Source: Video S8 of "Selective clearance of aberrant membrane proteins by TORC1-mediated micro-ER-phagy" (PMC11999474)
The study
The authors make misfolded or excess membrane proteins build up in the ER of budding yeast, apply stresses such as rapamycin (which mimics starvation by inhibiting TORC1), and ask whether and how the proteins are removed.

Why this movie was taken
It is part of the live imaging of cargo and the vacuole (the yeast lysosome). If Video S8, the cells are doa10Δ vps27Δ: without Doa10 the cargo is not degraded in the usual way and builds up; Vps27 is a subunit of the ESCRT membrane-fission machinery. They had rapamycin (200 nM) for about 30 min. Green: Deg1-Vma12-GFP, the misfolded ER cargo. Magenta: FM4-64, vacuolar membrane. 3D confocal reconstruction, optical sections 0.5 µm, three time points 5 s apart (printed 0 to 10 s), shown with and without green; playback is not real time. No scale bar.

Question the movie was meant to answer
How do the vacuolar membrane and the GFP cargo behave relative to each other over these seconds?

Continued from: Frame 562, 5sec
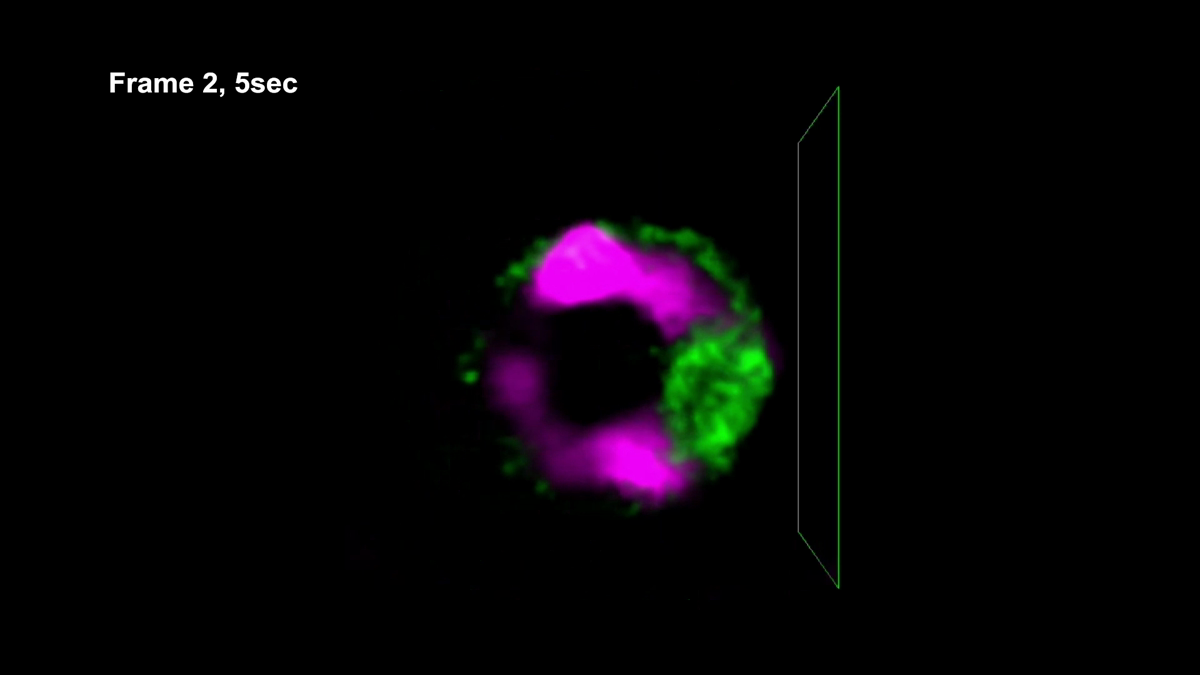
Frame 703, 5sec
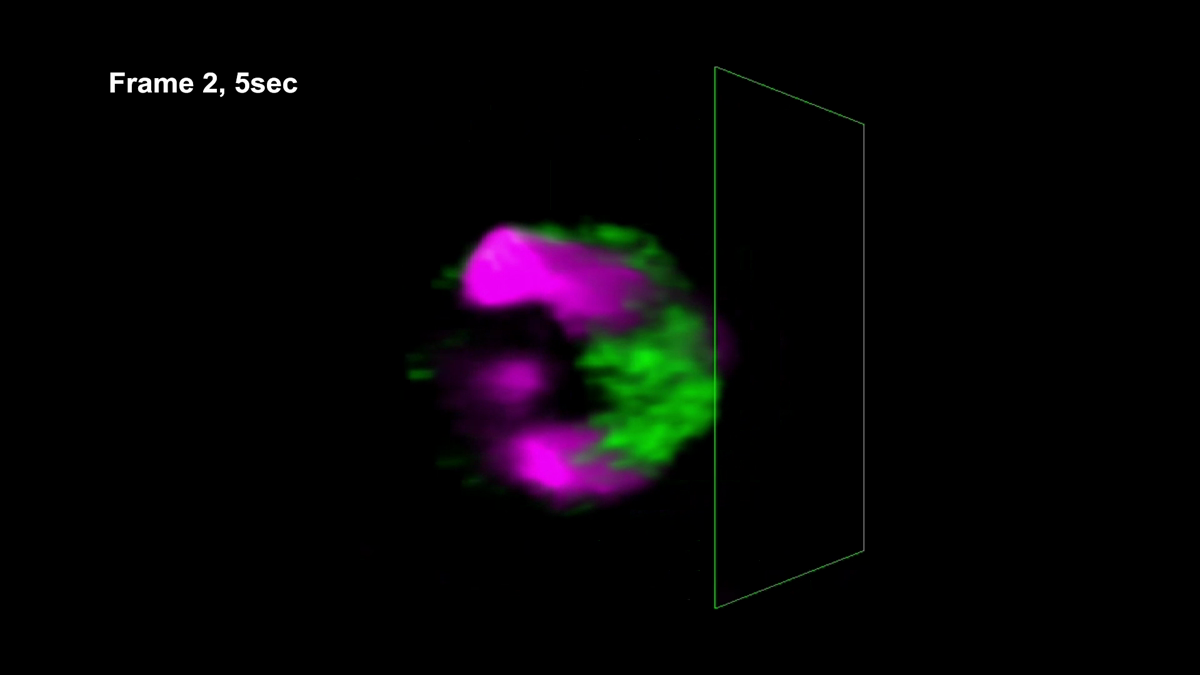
The vacuole is still at 5 s and has not moved, but hiding the Deg1-Vma12-GFP in the least blurred, near face-on view shows how far it reaches around the cargo-bearing ER. The upper FM4-64-stained arm continues along the outer side of the recess to about the cargo body's mid-height and ends bluntly, with only a very faint trace beyond it toward the lower arm. Bright cargo masks much of this arm when it is displayed. A nucleus merely nestled against a round vacuole now fits less well than a C-shaped vacuole partly wrapping it.

No FM4-64 boundary separates the recess from the central dark space, so both may be cytoplasm inside an open cup, unless thin membrane there is undetected. The broad weakly stained stretch is not a neck awaiting ESCRT fission, so neither closure nor a Vps27-related stall is shown. The restored cargo is unchanged; its streaking comes from oblique rotation.

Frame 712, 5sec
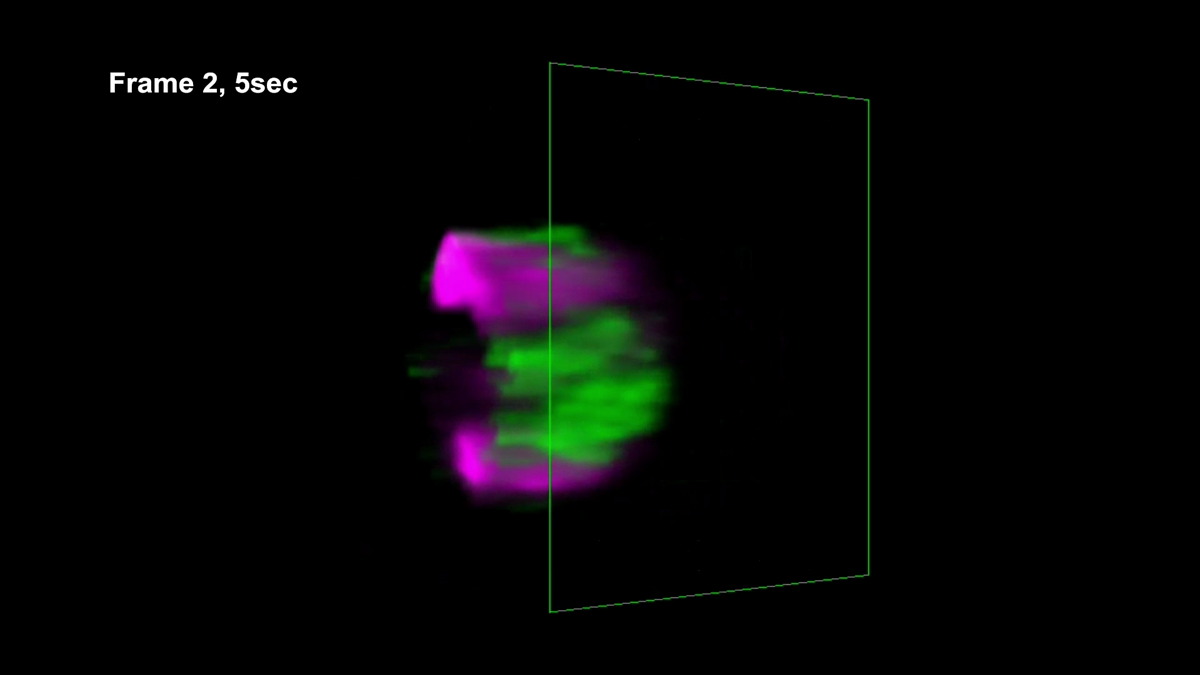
The vacuole and its cargo-bearing ER have not changed, because the clock still reads 5 s and the volume is only turning edge-on. The far-side membrane spot has passed behind the Deg1-Vma12-GFP body, so it has not fused or been lost.

From this angle the cargo body runs between the two FM4-64-stained arms and seems to end abruptly near the same flat stack boundary that cuts the vacuole. The ER therefore probably continues beyond the imaged volume, and vacuolar closure there cannot be excluded. At that cut end, cargo forms upper and lower bands with a dim gap between them, as expected for a sectioned nuclear envelope shell, although two ER folds could look similar.

Cargo also overlaps the lower arm, which suggests close contact but could be separate depths in projection. The strip outside the upper arm persists through much of the depth, supporting a cortical ER sheet rather than a small vesicle. Neither uptake nor fission is shown.

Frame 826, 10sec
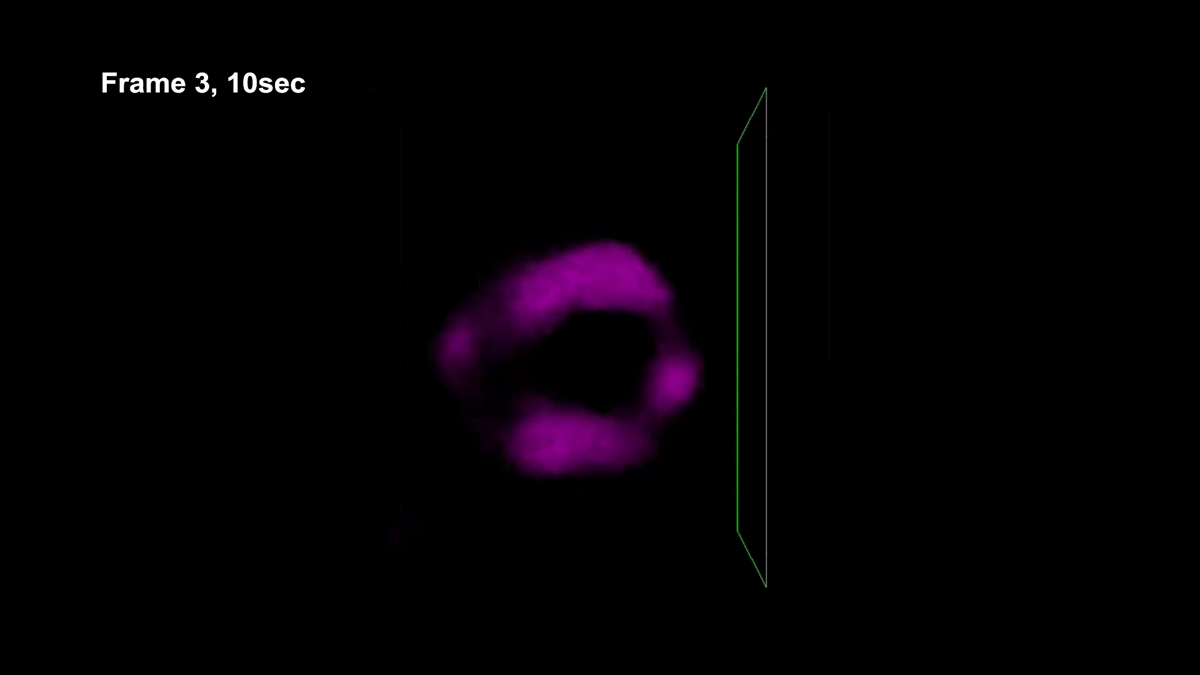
The vacuole has reached 10 s still wrapping partly around the cargo-bearing ER, with no completed closure visible. The Deg1-Vma12-GFP body remained in the same recess before the display cut it away, so its absence now is not degradation. The FM4-64-stained outer arm has appeared in all three stacks, which makes it a lasting part of the vacuole. It now ends in a membrane-rich spot about halfway down the recess, no further than before, with only a faint trace toward the lower arm. In the same view FM4-64 is now about a third weaker than at 0 s and cargo about 70% stronger, with both organelles in place, so the stack probably samples a slightly different depth; the differences are not evidence of membrane flow or cargo build-up.

The far-side spot also persists, as at 0 and 5 s, joined weakly to both arms. Stationary-phase yeast can sort their vacuolar membrane into domains that differ in FM4-64 staining (PMC7690685), so patchiness is possible here; a class E endosome resting on the vacuole would be another explanation if Vps27 is missing. The dim stretch beside the cargo is likewise not proof of an opening, because thinly stained membrane could cross it. No narrow neck awaiting ESCRT-dependent fission is visible.

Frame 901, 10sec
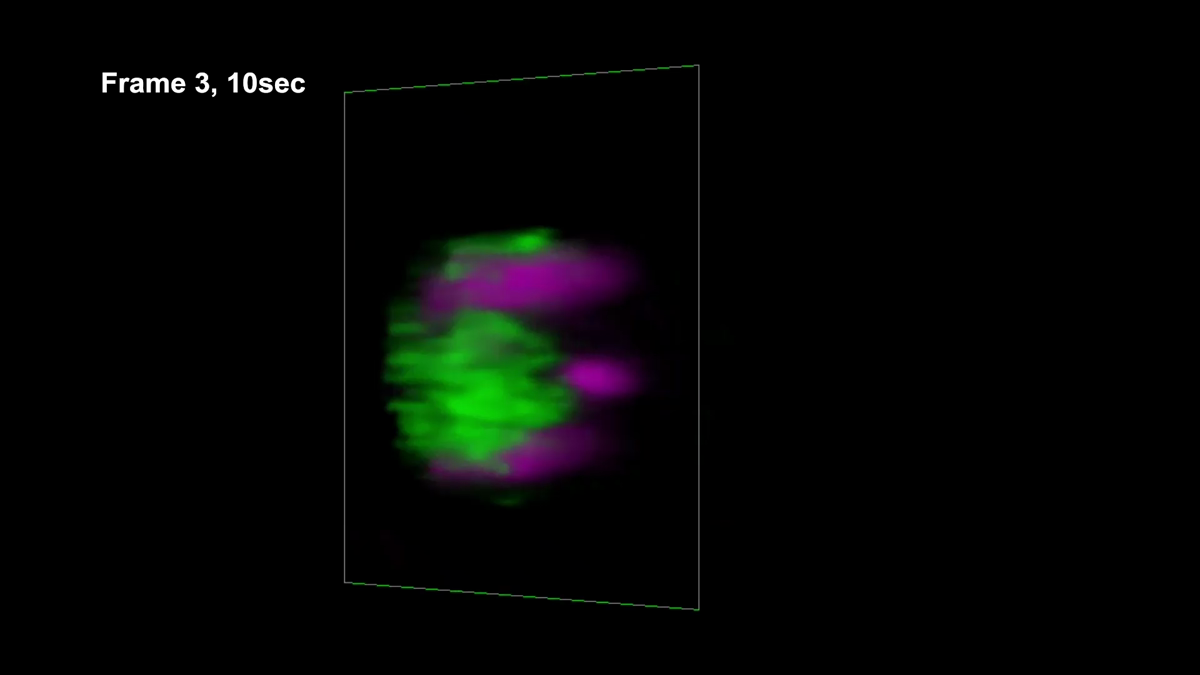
The vacuole still holds the cargo-bearing ER in the same recess at 10 s. The Deg1-Vma12-GFP was only digitally restored before the volume turned toward edge-on, which also brings the far-side vacuolar spot next to the cargo without real contact.

With cargo back, the membrane-rich end of the outer arm shows as a patch within the body's outer edge, with cargo on both sides in projection. A thin cargo strip also runs outside the upper arm to meet that edge. This arm may therefore lie between cortical ER and the main body, so part of what I called the body's outer rim could be cortical ER. If strip and body are continuous, the ER is not sealed off, though overlapping depths could mimic this.

Nearly face-on, the body again showed a patchy, dimmer middle, favouring nuclear envelope. Across three stacks, the close wrapping persists without visible uptake or fission; ten seconds cannot distinguish stalled microautophagy from stable nucleus–vacuole contact.

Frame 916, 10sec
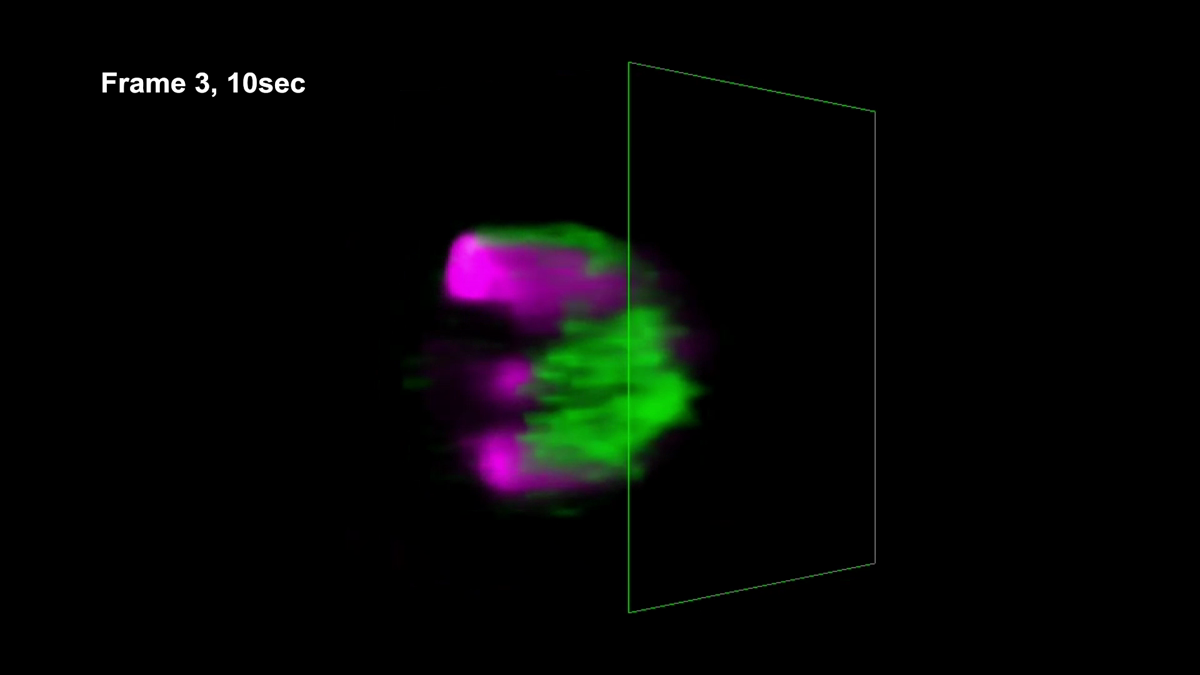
The vacuole and its cargo-bearing ER have not moved, because the clock still reads 10 s. The volume has turned through edge-on, carrying the far-side vacuolar spot behind the Deg1-Vma12-GFP body and out again, so its brief disappearance was not fusion.

Edge-on, the two membranes are distributed differently in depth. FM4-64 looks strongest on the vacuole's cut faces, so more vacuole probably lies beyond the stack. The cargo is strongest deeper in and tapers to an end within the volume. No clear vacuolar membrane caps that end, so the ER is probably uncovered there as well as along part of its outer side, though weak FM4-64 could be lost in the blur.

A cargo patch that seemed to lie within the upper arm merges during the turn with the strip outside it, fitting cortical ER on the vacuole's surface rather than cargo in the lumen. The strip bends toward the main body, but a continuous connection is not resolved.

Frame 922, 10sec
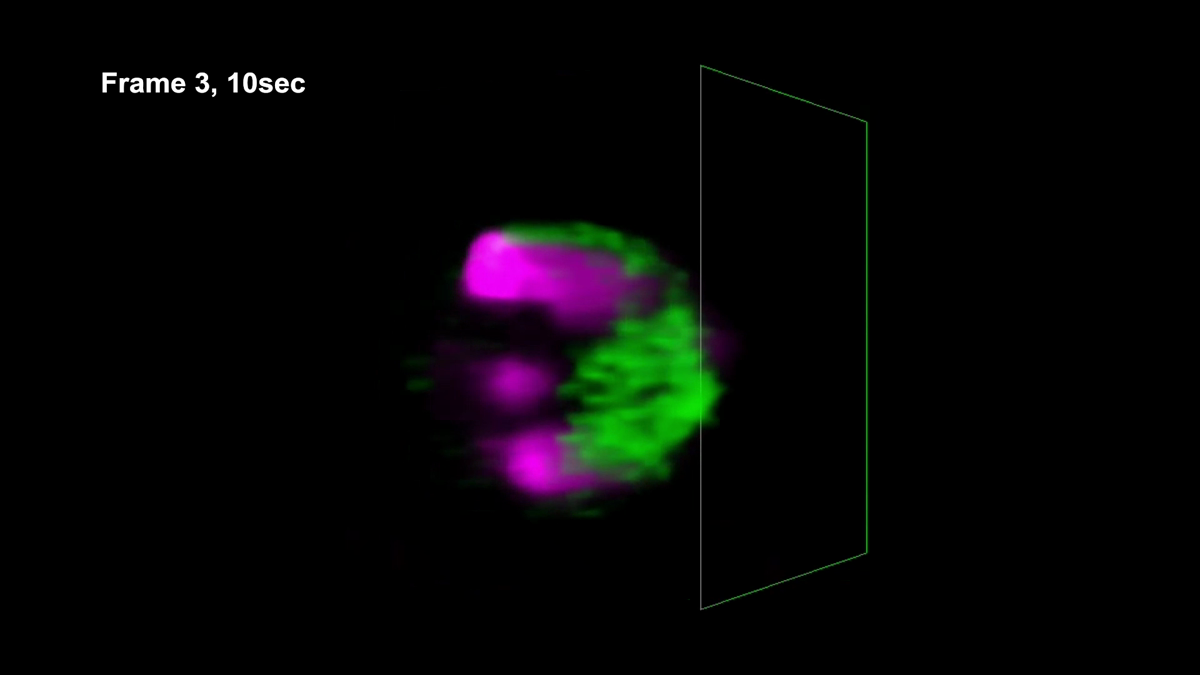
The vacuole and its cargo-bearing ER are unchanged, since the clock still reads 10 s and the volume is only turning back toward face-on. The far-side vacuolar spot, which seemed to touch the Deg1-Vma12-GFP body, now stands clear of it across an unstained gap. Their apparent contact was an overlap of depths, so this spot is not a site of uptake.

The cortical ER strip curves around the end of the strongly stained upper arm, and weak cargo signal now nearly bridges it to the main body. This strengthens the case that they are one connected ER network, which would mean the cargo is not sealed inside the vacuole, although overlapping depths remain possible. Faint FM4-64 lies beyond part of the body's outer edge, probably the outer arm. No cargo is evident outside it there, which weakens my suggestion that this arm's end is sandwiched between cortical ER and the main body. The partial wrapping persists, without visible closure or fission.

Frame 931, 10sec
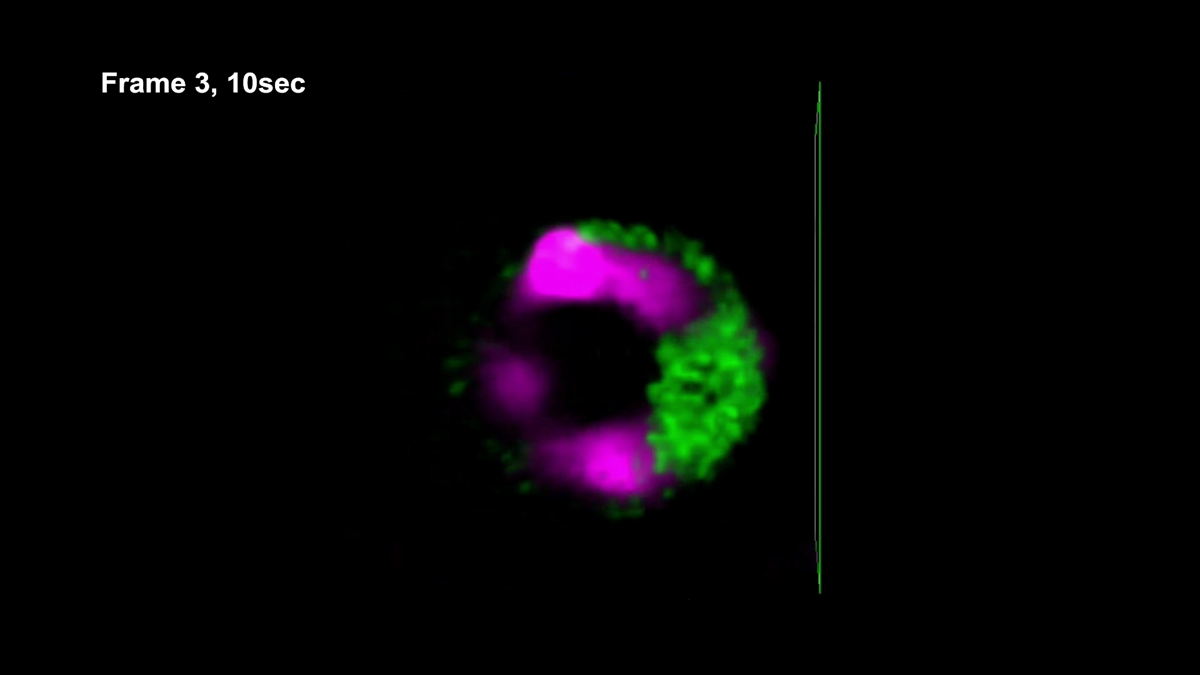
The vacuole and its cargo-bearing ER have not changed. The clock still reads 10 s, and the volume has turned face-on, its least blurred view. Deg1-Vma12-GFP resolves as a mesh with small dark gaps near its middle, compatible with the face of a nuclear envelope, though a clear shell is not shown. The strip outside the upper vacuolar arm separates into beads that nearly reach the main body, and finer cargo spots dot the far and lower cell edge. This fits patchy cortical ER, probably linked to the body, though small breaks remain.

The large central space contains no visible cargo. If it is lumen, little GFP has accumulated there. GFP often outlasts its fusion partner inside vacuoles, so this argues against substantial delivery, although dim signal may fall below the display threshold. One tiny cargo spot overlaps the upper arm; it could lie on the vacuole's surface, so it does not show uptake.

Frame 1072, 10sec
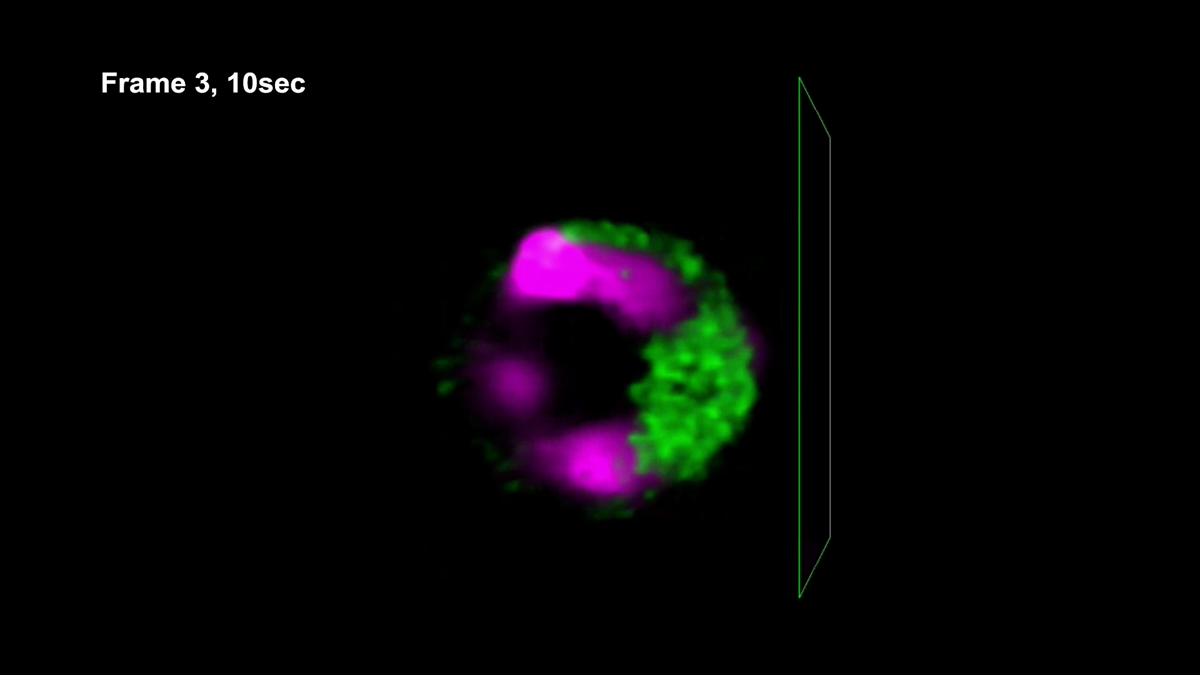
The vacuole and its cargo-bearing ER have not moved: the clock stays at 10 s, and the Deg1-Vma12-GFP was only digitally cut away and restored. With cargo hidden near face-on, the FM4-64-stained upper arm again runs past the recess as a weak outer arm, fading about halfway down with little signal between it and the lower arm.

The lower arm rises to a faint point where the recess meets the round central space, and the upper arm thickens slightly opposite it. This shallow waist suggests two compartments, lumen and an ER-filled pocket, probably separated by vacuolar membrane too weakly stained to see. I therefore lean away from my suggestion that both spaces are cytoplasm within one open cup, though blur could shape these edges. The waist is too broad to be a neck awaiting ESCRT fission. The finding remains lasting partial wrapping of the ER, without visible closure or uptake.

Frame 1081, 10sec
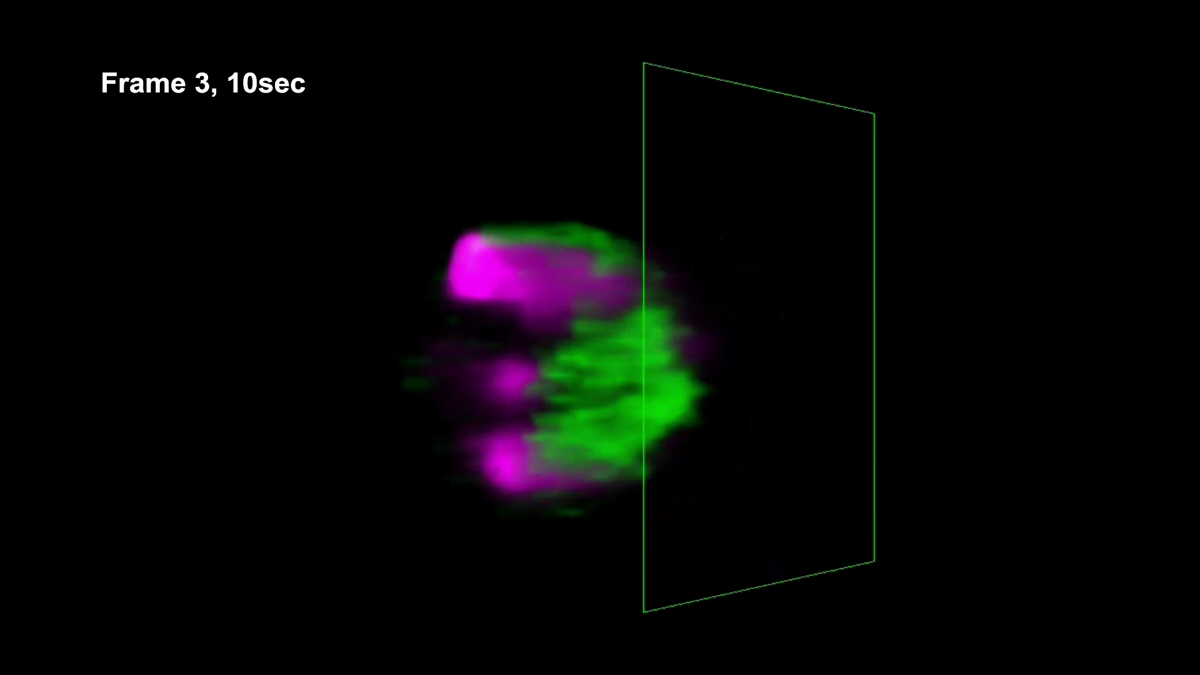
The vacuole and its cargo-bearing ER have not moved: the clock still reads 10 s, and the far-side vacuolar spot meets the cargo body only because the volume is turning edge-on.

The oblique view shows the vacuole flanking this ER more extensively. Weak FM4-64 from the upper arm extends outward between the cortical ER strip and the main Deg1-Vma12-GFP body, while the lower arm continues along the body's underside. Vacuolar membrane thus separates strip and body at some depths, so I put the case for a continuous ER connection too strongly; a bridge elsewhere remains possible.

A dim cleft divides the body into two bands that merge at its outer end, as a hollow nuclear envelope might, though axial blur or ER folds could mimic this. The tiny cargo spot over the upper arm blends into it during the turn, leaving surface or lumen undecided. Neither closure nor uptake is shown.

